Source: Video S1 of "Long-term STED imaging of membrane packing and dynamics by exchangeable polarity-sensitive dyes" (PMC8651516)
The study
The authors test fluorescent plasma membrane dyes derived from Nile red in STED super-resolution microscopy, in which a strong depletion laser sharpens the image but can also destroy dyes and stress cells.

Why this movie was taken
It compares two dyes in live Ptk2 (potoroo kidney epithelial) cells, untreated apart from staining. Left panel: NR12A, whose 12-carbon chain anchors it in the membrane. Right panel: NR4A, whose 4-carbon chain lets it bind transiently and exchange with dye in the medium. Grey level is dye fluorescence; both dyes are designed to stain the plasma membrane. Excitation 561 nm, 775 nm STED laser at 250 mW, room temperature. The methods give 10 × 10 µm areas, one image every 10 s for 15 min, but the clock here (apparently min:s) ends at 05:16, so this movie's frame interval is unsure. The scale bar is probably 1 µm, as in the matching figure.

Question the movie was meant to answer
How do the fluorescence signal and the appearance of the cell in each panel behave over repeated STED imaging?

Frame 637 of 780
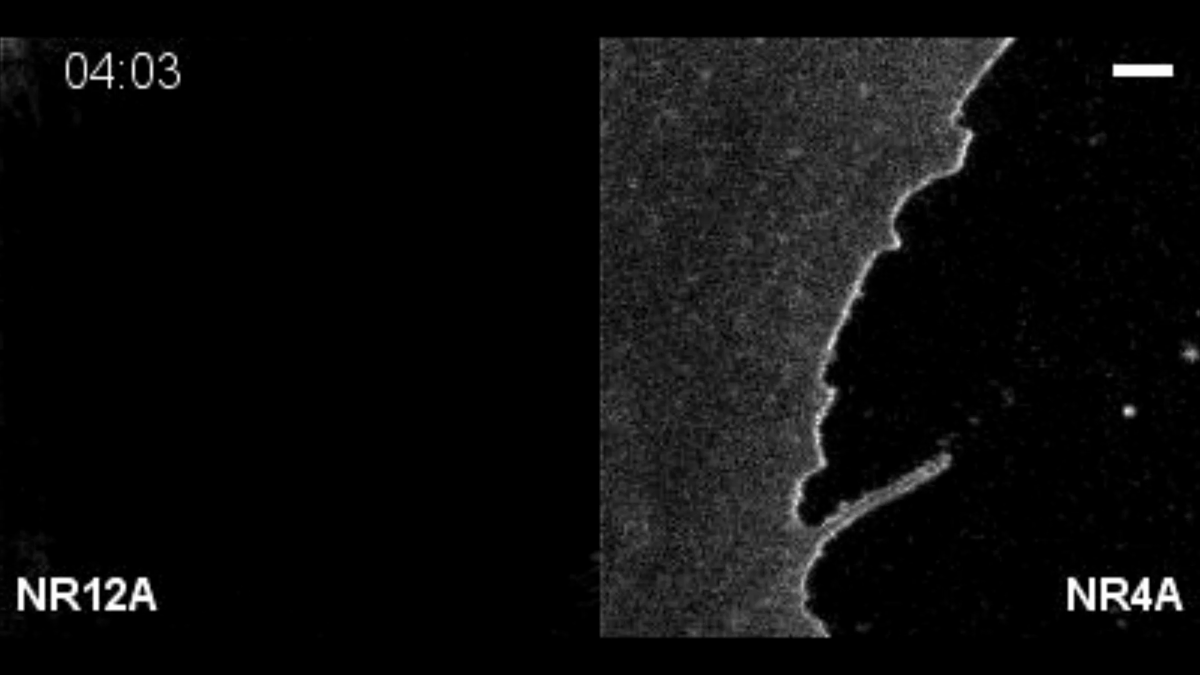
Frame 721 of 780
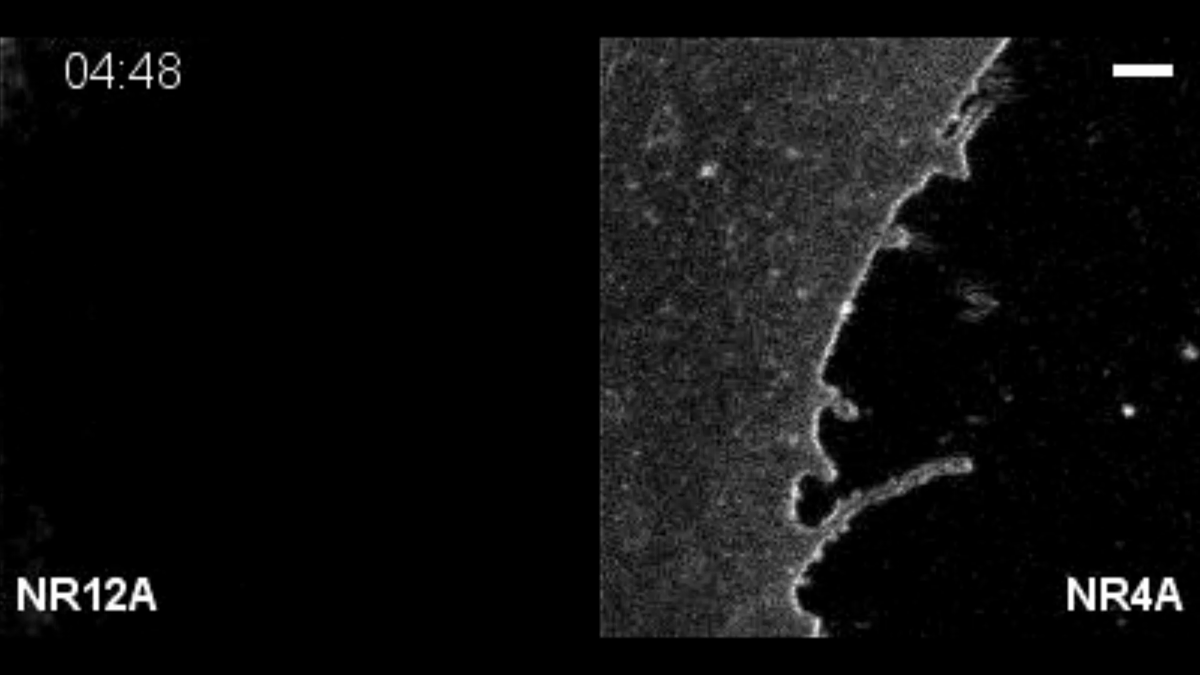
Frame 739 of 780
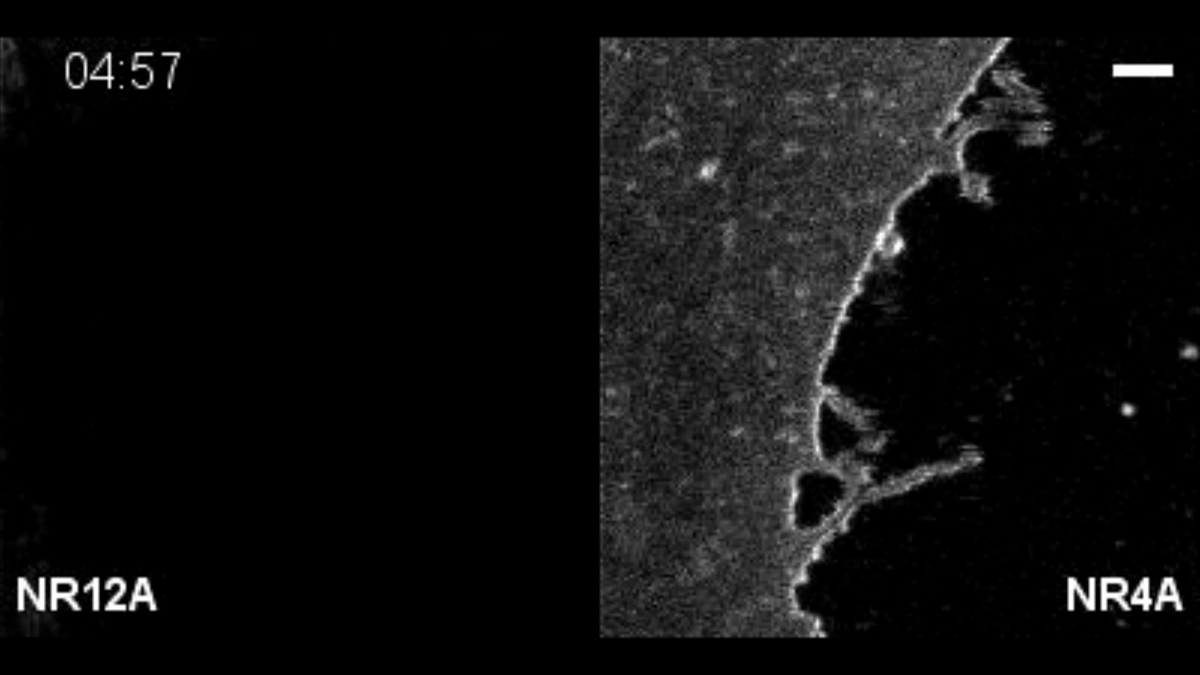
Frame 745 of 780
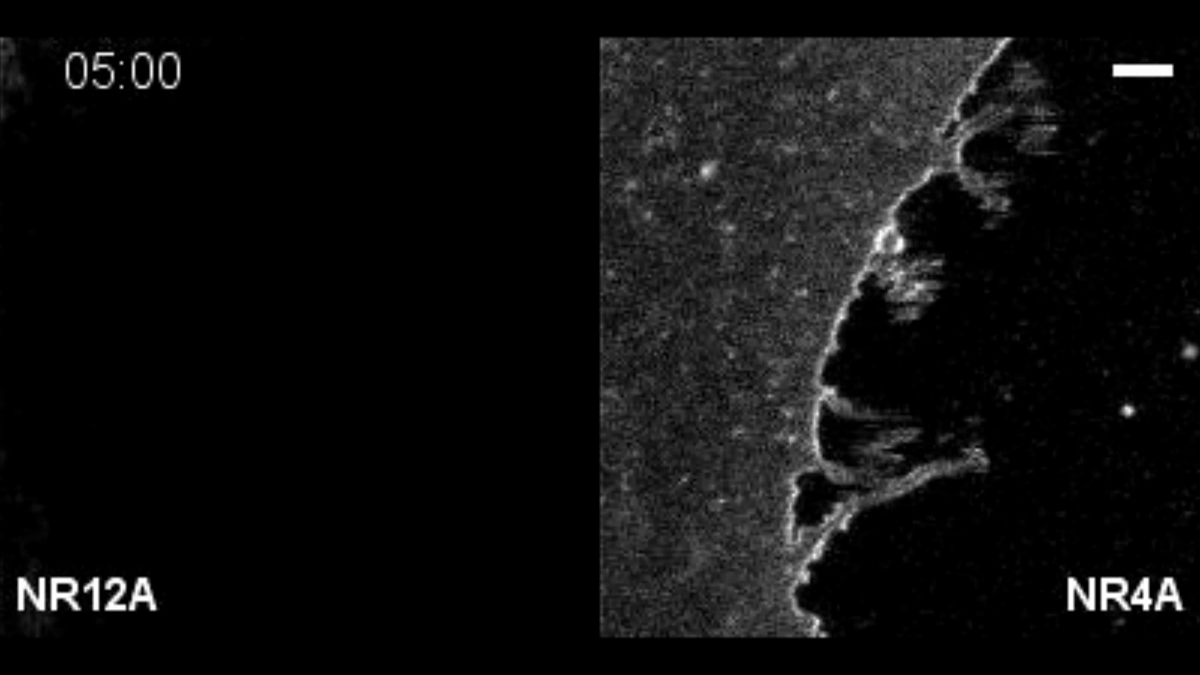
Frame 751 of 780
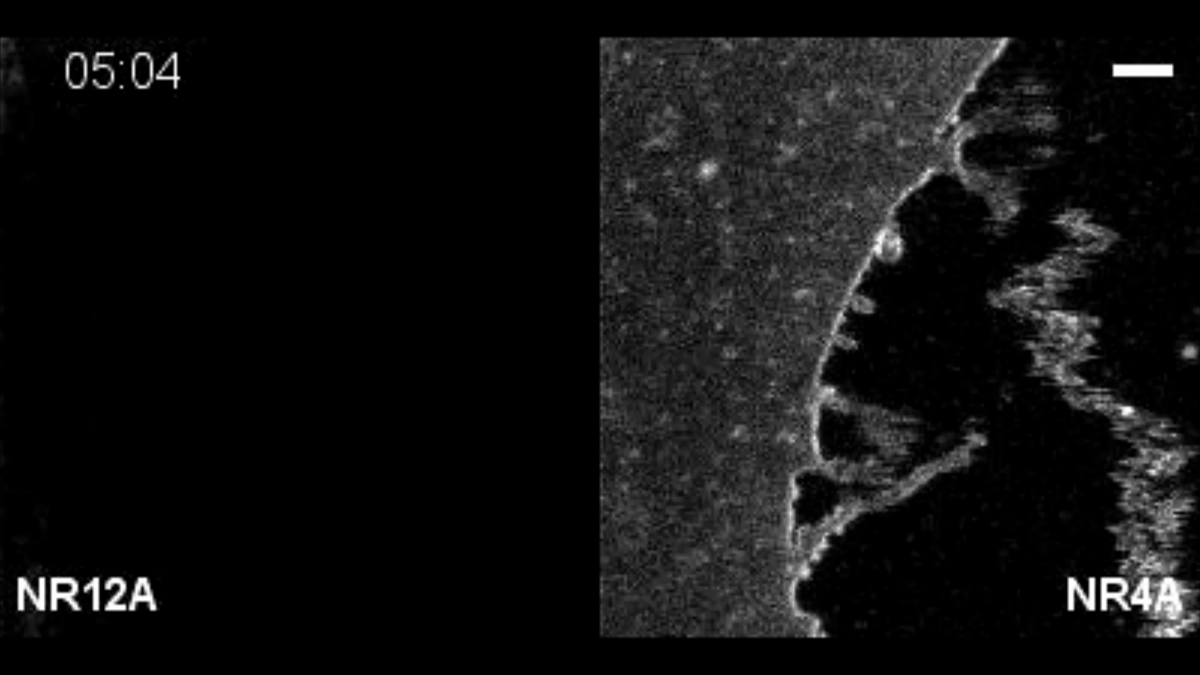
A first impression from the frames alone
The NR4A edge is stable for over 3 min, then fails at several separate sites within about 1 min. Frames: the margin keeps its scallops until about 3:28, gains roughly 0.1 µm bumps from about 3:34 to 4:03, and from 4:16 puts out strands, rings, fronds and buds at several sites, while the edge between them barely moves. Established: excited dyes can make reactive oxygen, which oxidises lipids and can disturb the cortex. Inference: the lag followed by near-simultaneous failure looks more like a cumulative threshold (antioxidant exhaustion, calcium entry, loss of membrane-cortex linkage) than damage in proportion to exposure. The same exchange that keeps the signal bright would also keep supplying photosensitiser, so NR4A's strength could also be the source of the stress. One cell without a control cannot prove this.

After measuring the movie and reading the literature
STED light damages a cell edge after delay
Under repeated STED scanning, the edge of one NR4A-stained kidney cell pulled in slowly for about four minutes, began to roughen at about three and a half minutes, then sprouted strands and buds at several places within about a minute, which the authors already describe as laser damage.

What cannot be tested comes first: this is one NR4A cell at one light dose, with no matched unexposed, unstained or antioxidant control, and no other movie of the paper shows untreated living cells under STED. The event is real; its main message is in the paper; the threshold explanation is not demonstrated.

The movie holds 100 distinct images, about 3.2 s apart. For three minutes the margin keeps its scallops, but it is not inert: it retracts 0.33 µm by 4 min. Fine bumps follow. Roughness leaves its baseline in 5 of 5 usable sections, between 214 and 268 s, and enlarged images agree. Other baselines and thresholds shift the earliest sections to anywhere from 182 to 243 s, so the start is known to about half a minute. Material beyond the edge appears in 6 of 6 sections at 265-287 s, as strands, rings and flapping fronds up to 2.7 µm. This second detector gives false early crossings with some baselines, so its 22 s spread should be read loosely. Interior bright spots rise from about 5 to 35 per image from 246 s. Edge sharpness also falls late, but blurring earlier images lowers roughness, so defocus does not explain the bumps.

Photodamage is the best explanation and is the authors' own: bright clusters and protrusions around 5 min from the 250 mW laser, absent without STED. Fig 2A ends at 256 s, Fig 2B at frame 75, and Fig S2B plots only intensity and packing. The no-STED control is another cell line and slowly gains thin protrusions and puncta by 18-27 min, so it is weaker than the text suggests.

A cumulative threshold would predict a sharp break. One section of two fits smooth exponential growth much better; the other is undecided. One dose rate cannot separate dose from time. That dye exchange feeds the damage is reasonable chemistry, but the NR12A cell is nearly invisible after 12 s.

The nearest paper is the source itself. Elsewhere, labelling lowers tolerated light, blebbing is a standard read-out, and another polarity-sensitive dye causes blebs. What is left is small: in this cell roughening came 3-57 s before outgrowth, section by section. Many cells, dose series and controls would be needed to call it a warning sign.

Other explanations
1. True dose threshold, a subtype of photodamage: for, 22 s spread of outgrowth onset over 6 sections with the main detector; against, roughness onsets spread over 54 s and one section grows smoothly. One dose rate cannot separate dose from clock time. About 20%.
2. NR4A exchange feeds the photosensitiser: plausible chemistry, untestable here. NR12A interior falls from 42.8 to 2.6 grey levels by 0:12, so that cell's fate is unseen. About 35% as a contributor.
3. Direct heating or endogenous absorbers with no dye needed: not excluded. About 20% as main route.
4. Normal protrusive activity, retraction or room-temperature stress: thin protrusions occur in confocal-only NR4A cells by 18-27 min, but slower and in C2BBe1. About 9%.
5. Focus or scan artefact: edge sharpness falls from 0.45 to 0.24-0.30 late, so some focus change is possible; but blur of comparable sharpness loss lowers roughness (20.7 to 19.8 and 18.6 nm), and rings and growing fronds are attached. Streaks fit fast motion during line scanning. About 3%.

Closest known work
PMC8651516 (source, passages read) is the nearest: same movie, same protrusions and clusters near 5 min, same cause. Left as new: only the timing of edge retraction and roughening in this one cell.
PMC4611486 (passages read): light-induced cell damage by intensity, dose and wavelength; labelling lowers the tolerated intensity. Differs: single-molecule illumination, survival after 20-24 h.
PMC8114953 (passages read): review; blebbing as a phototoxicity read-out, calcium used to assess STED damage.
PMC11077641 (passages read): the solvatochromic dye PK gives large blebs in time-lapse, FπCM does not; says Nile red probes have significant phototoxicity. Differs: confocal, other dyes.
PMC7450044 (passages read): HIDE probes, minutes-long STED of membranes; toxicity judged by cell division; no edge failure in passages read.
PMC10288265 (search summary only): photodynamic membrane permeabilisation kinetics.

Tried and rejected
Mask perimeter and residual areas: too sensitive to rings and fronds. Whole-margin roughness: dominated by the top rows. Bottom section: fixed band follows a moving edge. Late NR12A at high gain: no edge recoverable. Outgrowth starting at pre-existing cusps: six early sites picked by eye lie near cusps (mean 7 px, random 25 px, p = 0.002), but the sites were chosen after seeing them and nine sites including later ones give p = 0.26; not claimed. My first draft's lead of about 50 s everywhere was wrong: it ranges from 3 to 57 s.

